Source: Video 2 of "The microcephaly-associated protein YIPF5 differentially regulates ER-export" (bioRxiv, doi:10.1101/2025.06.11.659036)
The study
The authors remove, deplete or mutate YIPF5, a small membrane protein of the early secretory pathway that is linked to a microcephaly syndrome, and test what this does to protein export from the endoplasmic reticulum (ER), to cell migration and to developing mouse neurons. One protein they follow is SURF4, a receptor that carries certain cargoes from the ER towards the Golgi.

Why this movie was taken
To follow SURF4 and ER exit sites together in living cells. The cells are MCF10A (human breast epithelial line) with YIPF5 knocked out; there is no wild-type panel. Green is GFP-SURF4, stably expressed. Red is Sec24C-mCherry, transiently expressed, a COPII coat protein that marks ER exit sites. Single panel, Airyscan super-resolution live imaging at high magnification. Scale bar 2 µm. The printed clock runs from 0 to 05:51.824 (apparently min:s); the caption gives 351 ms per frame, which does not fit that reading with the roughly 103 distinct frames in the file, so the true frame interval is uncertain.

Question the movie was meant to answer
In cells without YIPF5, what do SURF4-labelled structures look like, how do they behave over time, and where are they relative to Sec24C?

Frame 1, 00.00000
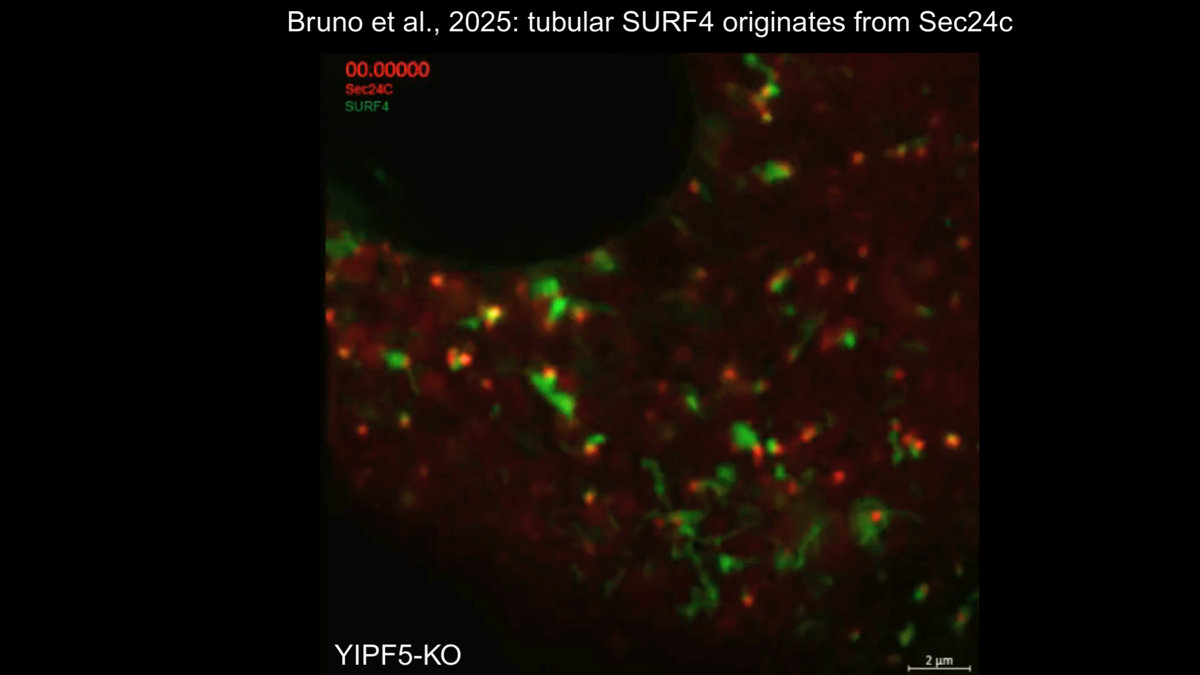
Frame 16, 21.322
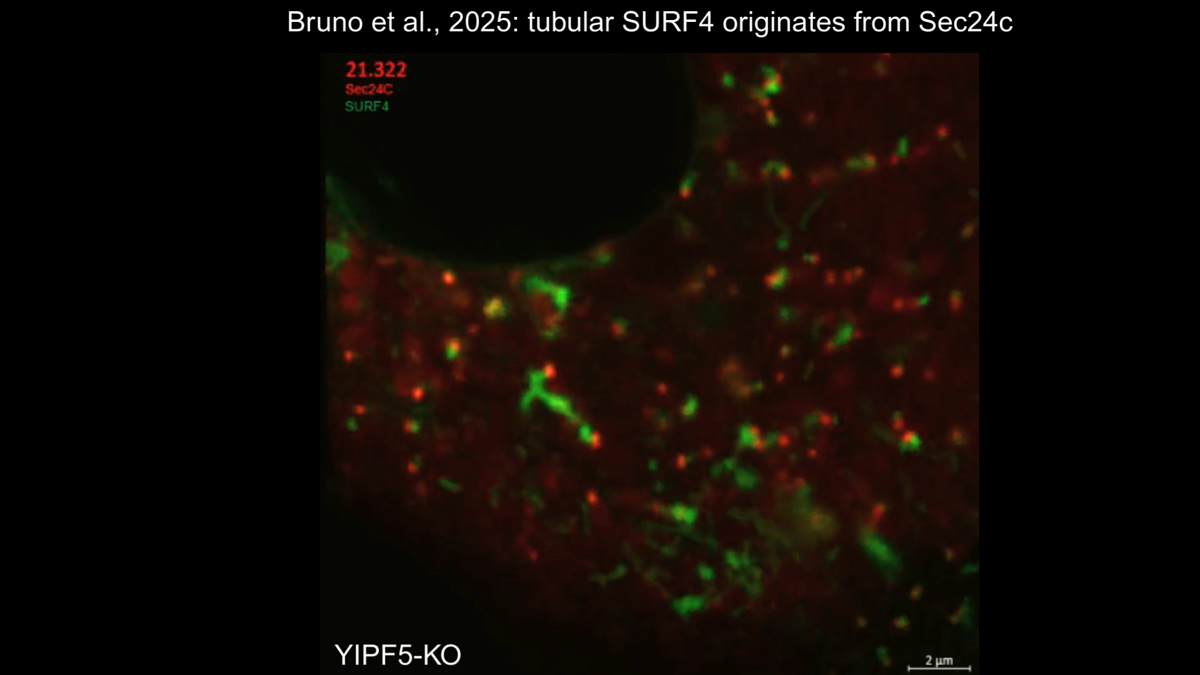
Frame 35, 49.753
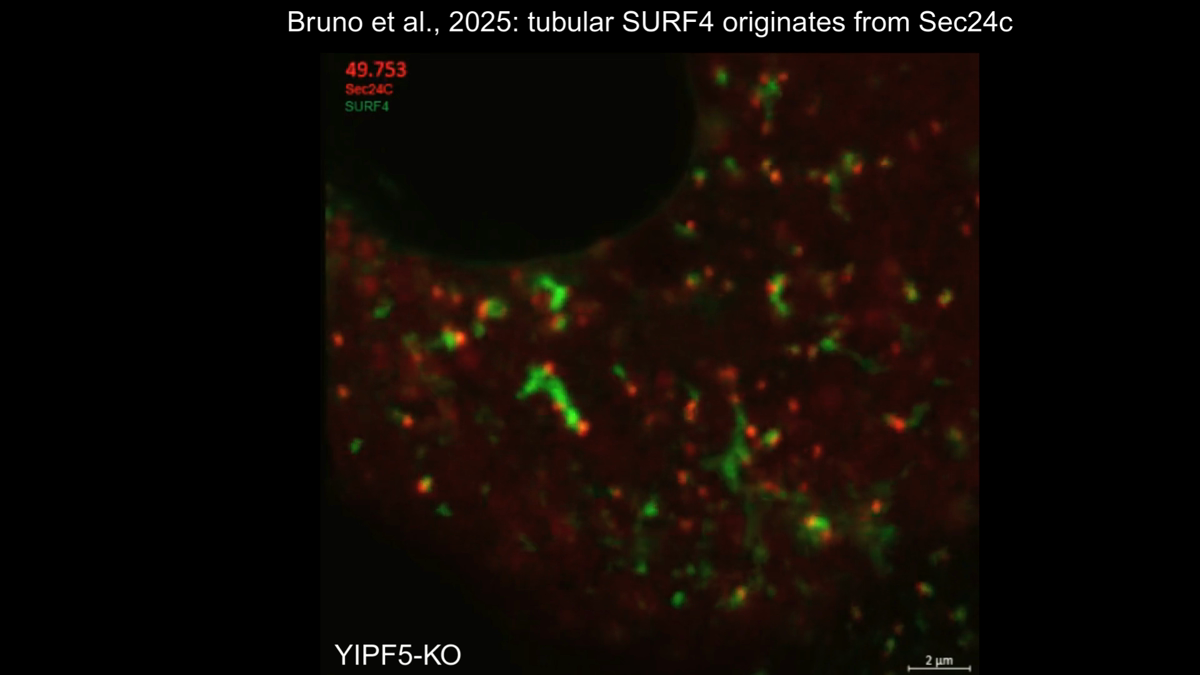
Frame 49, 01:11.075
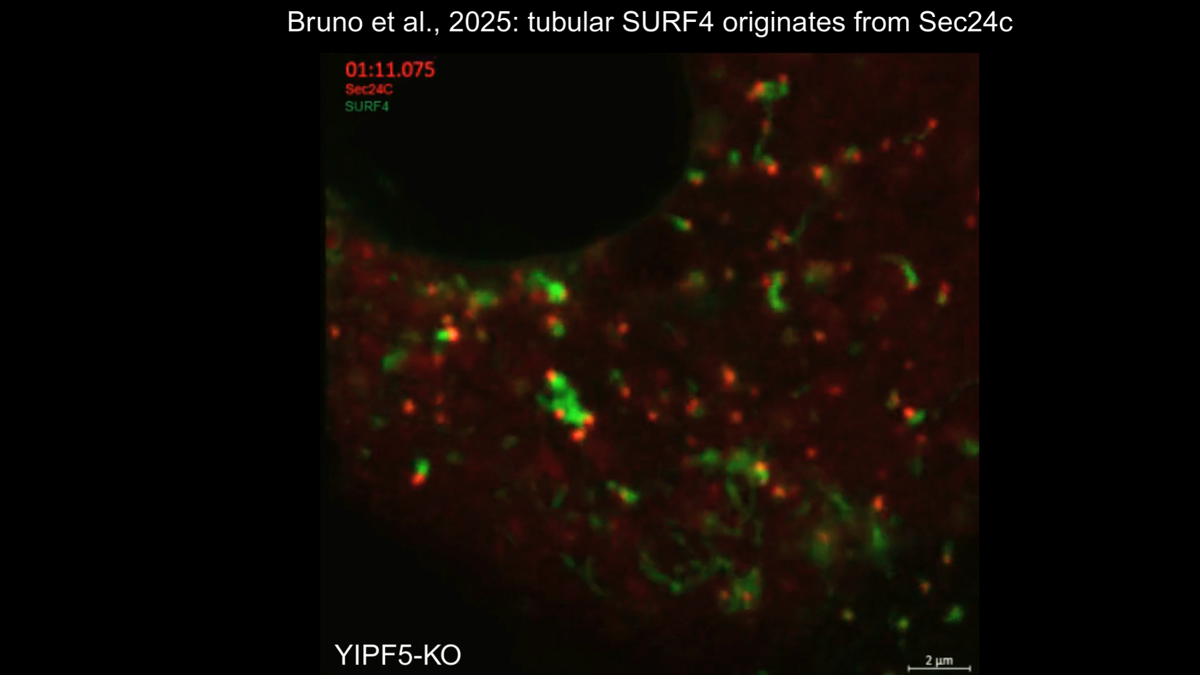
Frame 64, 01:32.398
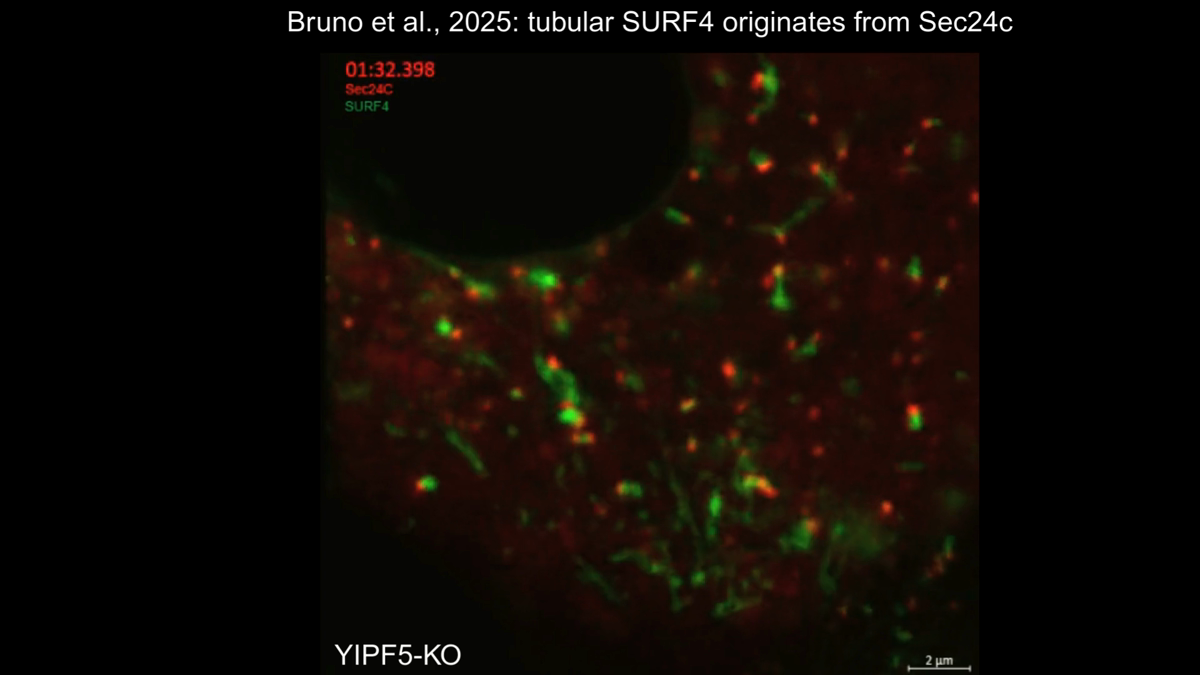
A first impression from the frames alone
SURF4 tubules tend to leave from the side of the body facing away from Sec24C. Seen: tubules at about frames 3, 46 and 193, and a tail beside the central body at about frames 195-207, extend from the SURF4 body on the side opposite the Sec24C spot. The coat stays at the base. Established: COPII has been reported to stay at exit sites while cargo leaves in uncoated carriers (PMC7390636). Inference: each body may be polarised, with a coated entry face and a pulling or tubulating exit face. The sample is small and was picked by eye, and at about frames 168-186 a tubule ends directly at Sec24C, so the rule is not absolute.

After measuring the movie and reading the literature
SURF4 tubules show no clear away-from-coat rule
In one cell, some SURF4 tubules leave a membrane body on the side opposite its Sec24C coat spot, but of 38 tubules marked with the coat hidden only 14 did so, against 14 sideways and 10 towards it, so the proposed rule is not established.

The claim that SURF4 tubules tend to leave from the side facing away from Sec24C did not hold when tubules were counted. I marked 60 tubules on green-only crops and then revealed Sec24C. Of 38 whose body touched a coat spot, 14 pointed away, 14 sideways and 10 towards it. Keeping one per site and period left 12, 11 and 9 of 32; automated tubule onsets gave 44, 39 and 34 of 117, inside the range of shifted controls. An automated count of all traced tubules was flat too, although the tracer recovered tubules painted in on either side.

The movie shows YIPF5-knockout cells, where the cargo receptor SURF4 gathers in bright bodies with thin, mobile tubules. The pairing of body and coat is real: Sec24C sits about 0.3 um from the SURF4 peak, more often than chance and in all directions, so the channels are not simply shifted. Some tubules do leave as described. Right of the nucleus one appears in frame 4, with Sec24C at its base; the authors print what appears to be this event in Fig. 4a. But at frames 42-48 a cited tubule leaves the end that carries Sec24C, the one near 193 lies in a tangle, and the tail at 198-207 measured 83 degrees, sideways.

Some results lean the other way. Bodies with a single coat spot tilt away (12, 11 and 6 of 29, p 0.058), as do tubules outside the tangle (p 0.062). At n=38 a mean cosine of 0.3 would be seen with 85% power, but 0.2 with only 55%. A strong rule is therefore unlikely in this cell; a weak bias is open. All counts come from one cell, and the blinding was partial.

The model of a coated entry face opposite an exit face is an inference this movie does not support. Its cause was untested: no COPI or microtubule marker, no wild-type panel, and neither other movie carries a coat marker.

What does hold is already in the source paper: tubules emerge from exit sites and 'COPII always stayed at ERES', with SEC31A at one end of SURF4 rods in Fig. 3d. Suppl. Fig. 3 adds no closer view. The nearest paper read, PMC7390636, reports coat left behind by uncoated Rab1 carriers. Raw two-channel data from more cells, scored at tubule birth, would settle whether a weak bias exists.

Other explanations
1. A weak true bias away from the coat, mean cosine about 0.1-0.3. For: the one-spot and outside-tangle subsets, the far-ring green in isolated pairs, a positive onset mean. Against: no full-set test is significant, and onset nulls reach the same value. About 25%.
2. Strong polarity, a coated entry face opposite an exit face. For: single examples and Fig. 3d insets. Against: checks. Under 5%.
3. Fixed channel misregistration. Offsets are isotropic, so it does not create the pairs. A lag between channels on moving tubules cannot be tested in this file.
4. Red-to-green spill. It adds green beside Sec24C, could hide an away bias near the body and could make tips seem to end at Sec24C. Rods had Sec24C at the end in 58% against 49-59% in shifted controls, and no clear excess after spill correction.
5. Tubules follow microtubules whatever the coat position. Compatible, untested: no microtubule marker.

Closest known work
Nearest: PMC7390636 (keyword passages read): COPII stays at ERES while cargo leaves in uncoated Rab1 carriers. Same: the coat stays behind. Differs: other cargoes, no YIPF5 loss, no exit-side angle in the passages read. Left as new here: only the angle test, and it is near flat.
PMC13279273 (passages): COPII and COPI in distinct, partly overlapping zones of an exit site; cites volume EM of COPI-positive tubules from COPII-positive clusters. Differs: cryo-ET of unperturbed cells.
PMC9929512 (review, passages): COPII at the tubule neck; SURF4-induced t-ERGIC (Yan 2022).
PMC6517409 (passages): subdomains within exit sites.
Shomron 2021, Weigel 2021 and Yan 2022 were seen only as cited, not opened. The source authors say their tubules differ from t-ERGIC.

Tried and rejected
Tests the claim needs: blind angles over many tubules (run: near flat); angles at tubule birth (run automatically: 117 onsets, within the nulls); registration (run: no shift); wild-type, COPI, microtubule and nocodazole tests (cannot be run, no such movie with a coat marker). Automated tracing draws false branches at the nuclear rim and in the tangle and is used only with its painted-in control. Averaged isolated pairs: toward side brighter near the body, as spill would give. Rod-end test: no excess over shifted controls. Blinding was partial, because merged crops had been seen; #6 and #8 come from one frame. One example sheet missed part of the right-of-nucleus event, so a check was used.

